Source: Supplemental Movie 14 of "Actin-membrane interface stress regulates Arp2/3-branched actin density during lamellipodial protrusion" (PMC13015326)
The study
The authors use mouse fibroblasts with endogenously tagged Arp2/3 complex, unable to make their own fibronectin, to ask how cell adhesion and physical conditions around the cell relate to branched actin at the cell edge.

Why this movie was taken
It tests thicker medium. Cells sit on glass coated with poly-L-lysine, which holds them by charge rather than through integrins. Methylcellulose (final 0.6%), which raises extracellular viscosity, is added at 10:00. Arpc2-mScarlet marks the Arp2/3 complex (apparently magenta) and GFP-Paxillin marks adhesion sites (apparently green); the colour assignment is inferred. Single merged confocal panel; printed clock in min:s, 00:00 to 57:30, about 75 s between distinct frames. Scale bar 10 µm.

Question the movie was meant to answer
Do the cell's spread area, its edge and the distribution of Arp2/3 change after extracellular viscosity is raised, and if so how and when?

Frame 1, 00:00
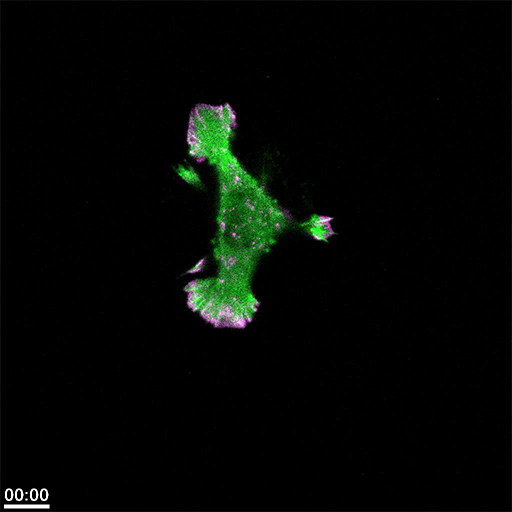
This mouse fibroblast spreads by pushing its edge outward with branched actin: the Arp2/3 complex, reported by Arpc2-mScarlet, nucleates new filaments from the sides of existing ones, and their growth against the membrane drives a lamellipodium. Paxillin normally gathers where integrins bind matrix, coupling actin to the substrate and recruiting signals that promote Rac activity. Here that loop should be weakened, because poly-L-lysine holds the cell by charge and the cell makes no fibronectin of its own. Methylcellulose at 10:00 will ask whether mechanical resistance from thicker medium alters Arp2/3 and spreading.

Before that addition, the cell is only partly spread, about 50 µm long, with protrusive activity confined to its ends. Arp2/3 lines the two broad ends and a small foot on a thin side process, while the concave flanks between them carry little. Paxillin is largely diffuse through the cytoplasm, dimmer over the probable nucleus, yet forms short radial streaks in the fan-shaped end, so some adhesion-like structures exist even here. Arp2/3 spots over the cell body are probably endocytic or vesicle-associated actin. The apparently separate pieces beside the cell probably join it above the focal plane. One frame cannot show whether these edges are advancing or retracting.

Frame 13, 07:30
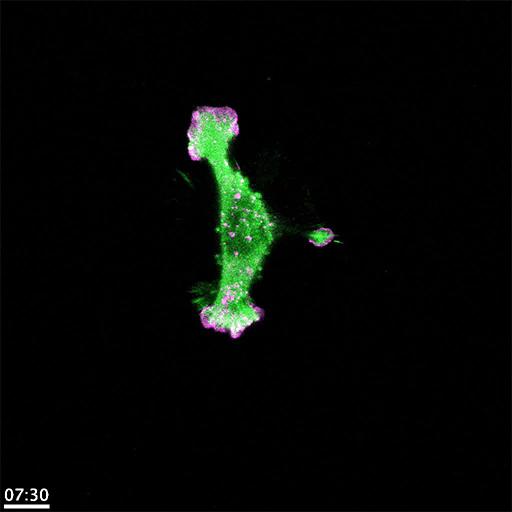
In still-normal medium, the cell remodels its protrusions without spreading: new branched actin at some edges is offset by withdrawal at others. The lower fan splits by 03:45, and one lobe then loses its Arp2/3 rim, leaving dim paxillin streaks beside a smaller end that keeps its rim and edges slightly outward. Those streaks are probably adhesions and retraction fibres outlasting the lamellipodium, which suggests that paxillin sites alone do not sustain Arp2/3 activity here.

The side foot collapses to a spiky remnant by 05:00, then rebuilds a small rounded lamellipodium with an Arp2/3 rim by 07:30, so local assembly can restart within minutes. The upper end holds its position with Arp2/3 along its margin, perhaps because filament growth there is balanced by retrograde flow. The small processes beside the cell thin or vanish, and the body's side corner pulls in, consistent with contraction against weak anchorage. This restless, slightly shrinking state is the baseline for judging methylcellulose.

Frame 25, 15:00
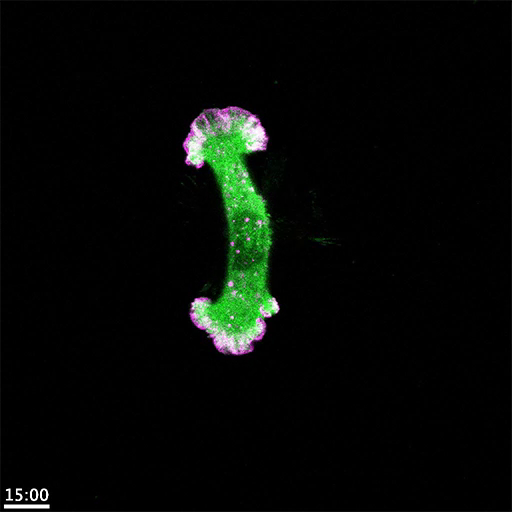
Soon after methylcellulose is added, the cell shifts from restless exchange to net growth of lamellipodia at both ends, gaining about a quarter in area between 10:00 and 15:00. The upper end begins to widen by 11:15 and clearly fans out by 12:30, going from about 12 to 19 µm across by 15:00. It grows sideways while its tip barely advances. The lower end extends about 4 µm and builds several lobes. Arp2/3 follows the new margins in a nearly continuous rim backed by a band 3 to 4 µm deep, so branched assembly is expanding. Short radial paxillin streaks lie behind it, perhaps new adhesions.

Viscous load may press membrane against growing filaments, favouring denser branching and flatter protrusion: branched networks grow denser under load [PMC9328761], and other cells quickly gain area when switched to thick medium [PMC9561764]. One cell cannot exclude an effect of the addition itself.

The side foot has already lost most of its Arp2/3 rim at 10:00, around the moment of addition, so methylcellulose probably did not start its failure. It then withdraws, leaving faint paxillin streaks, and the body's corner pulls in by 15:00, probably as tension on it is released. The flanks also lose many of their small, bleb-like knobs.

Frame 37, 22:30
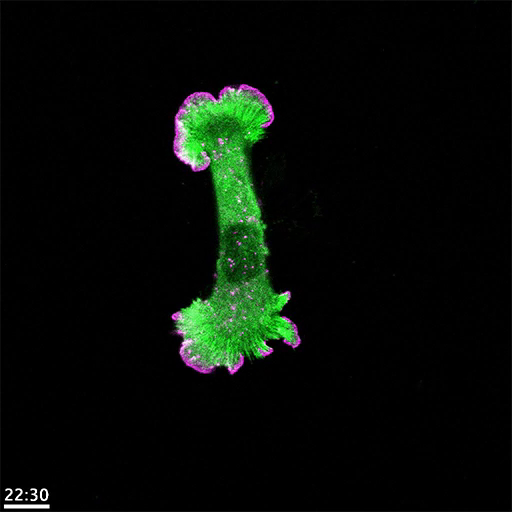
The cell keeps spreading in thick medium, now with advance as well as widening, while adhesion-like paxillin structures build behind the lamellipodia. Its area grows by about half in these 7.5 minutes. The lower lobes fuse into one smooth fan by 18:45, with a deep Arp2/3 band along its front and radial paxillin streaks behind. The fan then breaks up from 20:00: its edge divides into separate lobes that still protrude with Arp2/3 at their tips, while the gaps between them lose the rim and end in bare paxillin streaks. As before addition, paxillin sites do not ensure local Arp2/3 activity.

The upper end advances mostly after 20:00. Between 20:00 and 22:30 the Arp2/3 band at both ends narrows abruptly, from about 3 to 4 µm deep to about 2 µm, as longer paxillin streaks strengthen behind it. Perhaps maturing adhesions slow retrograde flow, or branches are dismantled closer to the edge; in other cells, thick medium does slow retrograde flow [PMC9561764, PMC9646524]. Overall the cell lengthens from about 56 to 65 µm, and its lower end widens from about 20 to 28 µm. The flanks remain largely without Arp2/3, so the response stays polarised to the ends.

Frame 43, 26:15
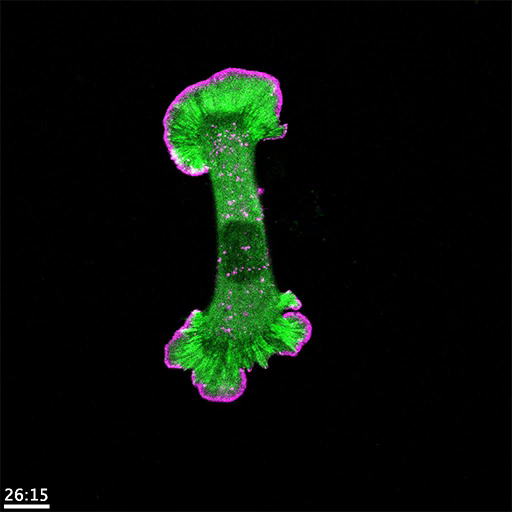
The cell is now in its fastest phase of spreading, gaining almost 90 µm² of area per minute, about twice the rate before 22:30, because branched-actin protrusion heals gaps in its edge as well as pushing it outward. At the upper end, the cleft between two lobes persists at 23:45, then closes by 25:00. A single Arp2/3 rim now spans a smooth fan that has advanced about 4 µm. Assembly at the lobe margins probably spread into the cleft, and radial paxillin streaks extend behind it.

At the lower end, the tip lobe pushes out about 6 µm behind its Arp2/3 rim while gaps move around it. One side has lost its lamellipodium by 23:45, leaving bare paxillin spikes; between 25:00 and 26:15, an Arp2/3-rimmed lobe spreads over this site. Meanwhile, the margin between the tip and the opposite lobe loses its rim, exposing other streaks. Paxillin streaks thus do not ensure Arp2/3 activity, but may remain as footholds for renewed protrusion.

Overall, the cell lengthens from about 65 to 75 µm, while its flanks stay nearly fixed. The continued growth fits a sustained response to viscosity, though this cell alone cannot prove cause.

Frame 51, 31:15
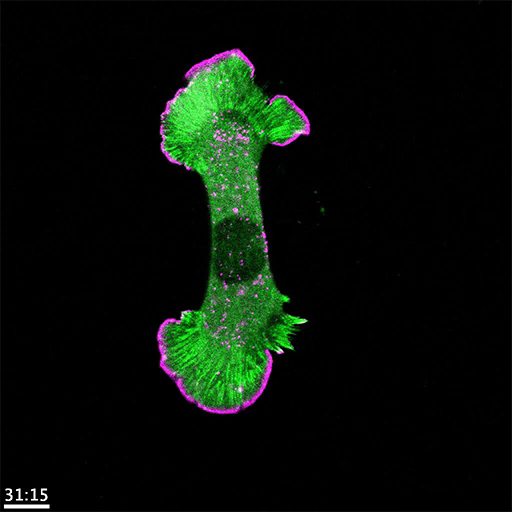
The cell keeps lengthening, from about 75 to 82 µm, though its area now grows at only about half the previous rate, and its two ends behave differently: the lower end consolidates its lamellipodium while the upper one breaks up. At the lower end, the lobe that had regrown over bare paxillin spikes joins the tip lobe by 28:45, and the remaining notch on the other side of the tip fills by 30:00, leaving one fan with a continuous Arp2/3 rim. The healed site has therefore become a lasting part of the front, which supports the idea of old adhesions as footholds. The lobe on the opposite side, which was fully rimmed at 26:15, loses that rim from 27:30 and shrinks to paxillin-rich spikes.

At the upper end, the tip still advances about 4 µm, but the shoulder loses Arp2/3 from 28:45, opening a cleft lined with paxillin streaks. Beyond it, a small process becomes an Arp2/3-rimmed lobe. On the opposite shoulder, Arp2/3 and paxillin overlap in a broad band at 30:00, and the edge then withdraws, perhaps as a ruffle folding back. Branched assembly thus remains locally unstable even during net spreading, possibly because of shifting Rac activity or membrane tension.

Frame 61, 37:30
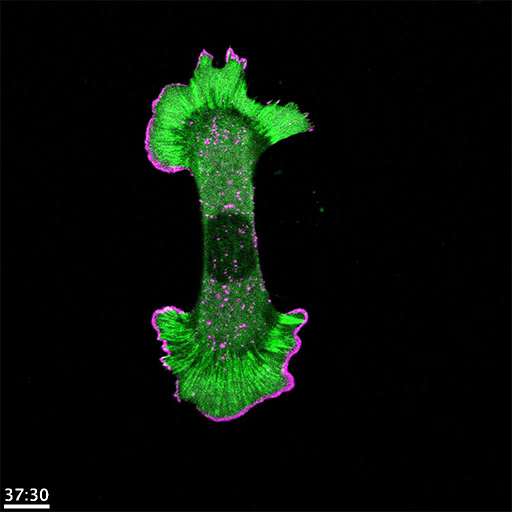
The cell has nearly stopped lengthening, at about 82 to 83 µm, and gains area slowly, because branched-actin protrusion now shifts sideways while its upper tip fails. There, the cleft seen at 31:15 fills by 33:45, when one Arp2/3 rim spans the tip and neighbouring lobe. From 35:00 that rim thins and disappears along the shared shoulder; the tip notches by 36:15 and is left as ragged prongs with only small Arp2/3 caps. The neighbouring lobe has lost almost all its rim by 37:30. Paxillin remains abundant in both, partly as a diffuse signal. The opposite lobe strengthens its Arp2/3 rim from 35:00 and advances about 2 µm, possibly as the lobes compete for Rac activity or actin subunits.

At the lower end, Arp2/3 spreads toward the old paxillin spikes; one spike becomes a small rounded lobe at 36:15, and a rim covers that side by 37:30, after its margin has moved out several micrometres. This supports spikes as footholds for renewed protrusion. The other side meanwhile breaks its rim into patches. High viscosity thus has not stabilised individual lamellipodia.

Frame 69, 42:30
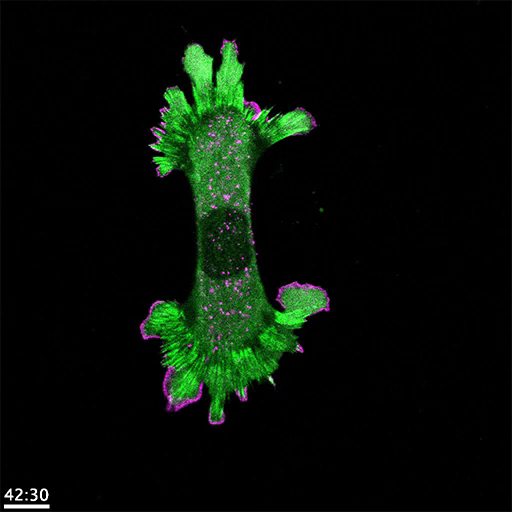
The cell has switched from fan-like spreading to fragmented protrusion. Branched actin is now restricted to separate lobes, with Arp2/3 lining a clearly smaller share of the edge than at 37:30. Total area therefore stalls near 1,700 µm²: the upper end and the lower tip lose lamellipodium, while new lobes at the sides of the lower end replace it. Length rises slightly, to about 86 µm.

At the lower end, Arp2/3 leaves most of the tip by 38:45 and the adjoining corner by 40:00. That corner is still spread without its rim and withdraws only by 42:30, so loss of branching precedes retraction, as expected if assembly was holding the edge out. A narrow, Arp2/3-capped prong and bare paxillin streaks remain. Meanwhile a side lobe fans out about 5 µm, and on the other side a small capped spike widens into a rimmed lobe, again fitting footholds. The side lobe's paxillin is mostly diffuse, so its adhesions are probably immature.

At the upper end, the lobe that was advancing at 37:30 loses its rim by 40:00 and collapses to spikes. The tip prongs lengthen behind Arp2/3 caps, which thin by 42:30. Shifting Rac activity or local depletion could drive this turnover; viscosity evidently does not prevent it.

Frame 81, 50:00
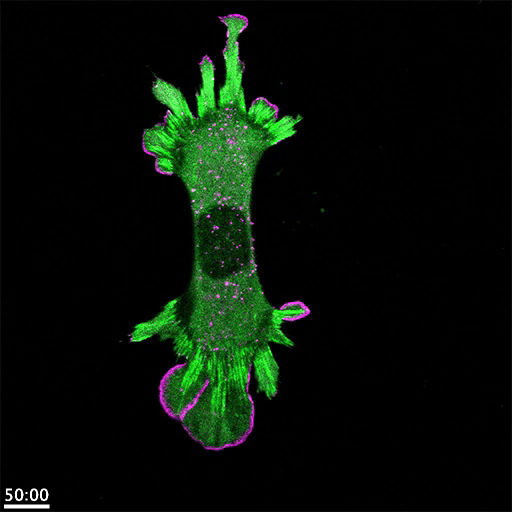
The cell resumes lengthening, from about 86 to 97 µm, by concentrating branched-actin growth in a few protrusions, while its area rises only a few percent. The fragmentation seen at 42:30 is therefore reversing at the lower tip but not at the upper end, which still consists of separate processes. At the lower end, the Arp2/3-capped prong rounds out by 45:00, merges with its neighbour by 46:15 and becomes a smooth fan about 15 µm wide. Its continuous rim runs ahead of the paxillin streaks, so protrusion probably outpaces adhesion assembly.

Beside it, one lobe loses its rim, collapses to a paxillin spike by 46:15, then regrows around that spike from 47:30. It touches the fan by 48:45, and Arp2/3 still marks their boundary at 50:00. The diffuse-paxillin side lobe also collapses, but its spike gains a new rimmed lobe by 50:00, strengthening the foothold idea. Other lower lobes lose Arp2/3 and narrow to spikes.

At the upper end, one prong stretches about 6 µm and flares behind an Arp2/3 cap from 48:45, while its neighbour withdraws and re-extends. Several side lobes there gain rims at 47:30 to 48:45, and some have lost them again by 50:00. Competition for Rac activity or membrane could explain this selectivity.

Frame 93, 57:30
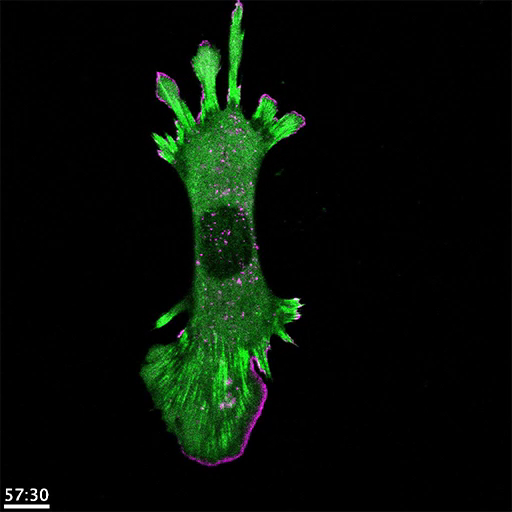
The lower end rebuilds a broad lamellipodium, but branched assembly then shifts from one side of it to the other. The Arp2/3 boundary between the two lobes disappears by 51:15, leaving one fan. The side facing the former lobe spreads about 6 µm, its margin still moving out at 55:00 and in part until 56:15, and fills with radial paxillin streaks as adhesions catch up, while the opposite margin goes bare by 53:45. Arp2/3 returns to that margin in patches at 55:00 and pushes it out by 56:15; the first side's rim is then thin, and by 57:30 it is gone and the edge has begun to withdraw, though still widely spread. Local inhibition or competition for Rac activity could cause this alternation. Transient Arp2/3 patches inside the fan may be dorsal ruffles.

The small side lobe gains paxillin streaks but loses its rim and collapses to spikes by 56:15. At the upper end, old prongs regain rimmed tips while the longest narrows and reaches the field edge, so length is now at least 104 µm, against about 51 at the start. Area, in contrast, has almost levelled off at about three times its value at 10:00. After viscosity rose, spreading was thus sustained but locally unstable; one cell cannot prove cause.

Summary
This fibroblast spreads when Arp2/3 nucleates branched filaments that push the membrane outward, while adhesions marked by paxillin streaks probably anchor the advance. Before methylcellulose, protrusions formed and collapsed while area shrank by about a seventh, and the side foot was already failing at 10:00. Both ends began to broaden from 11:15 and were fanned by 15:00, with Arp2/3 in a rim and deeper bands. Spreading was fastest from 22:30 to 26:15, at almost 90 µm² per minute. By 31:15 the cell had lengthened from about 51 to 82 µm, and a sharp Arp2/3 rim fronted long radial paxillin streaks. Area growth then slowed and stalled near 1,700 µm² by about 40:00, as branched assembly broke up into separate lobes and prongs. The lower end rebuilt a broad fan by 50:00, and by 57:30 its rim had moved to one side while the upper end remained as narrow processes. Final length was at least 104 µm, with one process reaching the field edge. The flanks stayed nearly without a rim, so growth remained polarised. Rims repeatedly disappeared while adhesion streaks persisted.

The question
Partly. After viscosity rose, spread area increased about threefold (roughly 550 µm² at 10:00 to 1,830 at 57:30), and the edge changed from small, patchy protrusions to broad fans, then to a mix of fans and prongs. Arp2/3 shifted from short rims and patches (10:00) to rims with bands 3 to 4 µm deep (15:00), to sharp, nearly continuous rims about 1.3 µm deep (27:30 to 31:15), then to lobe caps (42:30) and a one-sided rim (57:30). The share of edge lined by Arp2/3 rose from about a quarter to a half by 26:15, then fell to about a fifth. Comparing 00:00 to 10:00 with 11:15 to 15:00 shows the onset, within minutes of addition. In the paper's companion movie without methylcellulose, one cell gained only about a fifth in area at its peak, lengthened from 58 to 68 µm and kept two compact ends, so ordinary slow spreading is an unlikely full explanation. In other cells, thick medium also raises cell area within about 30 minutes [PMC9561764], and 0.6% methylcellulose gives denser branched actin and stronger Arp3 signal at the front [PMC9646524]. Still, this is one treated cell against one comparison cell, without a mock addition of plain medium, and its match to the treatment is not fully certain, so cause is supported but not shown.

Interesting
1. *Old adhesions as footholds.* Several bare paxillin spikes later gained Arp2/3-rimmed lobes (25:00 to 26:15, 36:15, 47:30 to 50:00), and the first of these became part of the lasting lower fan. Residual adhesions may bias where Rac restarts assembly. Moderately sure, since not every spike regrew. Test: map regrowth against prior adhesions across many cells, with a Rac sensor and paxillin or FAK loss.

2. *Band sharpening as adhesions lengthen.* Deep Arp2/3 bands narrowed at both ends mainly between 20:00 and 25:00, just as spreading sped up and paxillin streaks grew, despite poly-L-lysine. The comparison cell's bands thinned only slowly, to about 1.8 µm after 45 minutes. Integrins may engage serum or secreted matrix and slow retrograde flow; faster debranching or flatter edges are alternatives. Sure of the pattern, unsure of the cause. Test: integrin blockade, matrix-depleted serum, and actin speckle tracking.

3. *Rim loss before withdrawal, and alternation.* A lower corner stayed spread after losing Arp2/3 (40:00), then withdrew by 42:30; later, assembly alternated between sides of the fan (51:15 to 57:30). Competition for Rac or membrane tension could explain this. Fairly sure of the order, but competition is a guess. Test: local optogenetic Rac activation while imaging the opposite side.

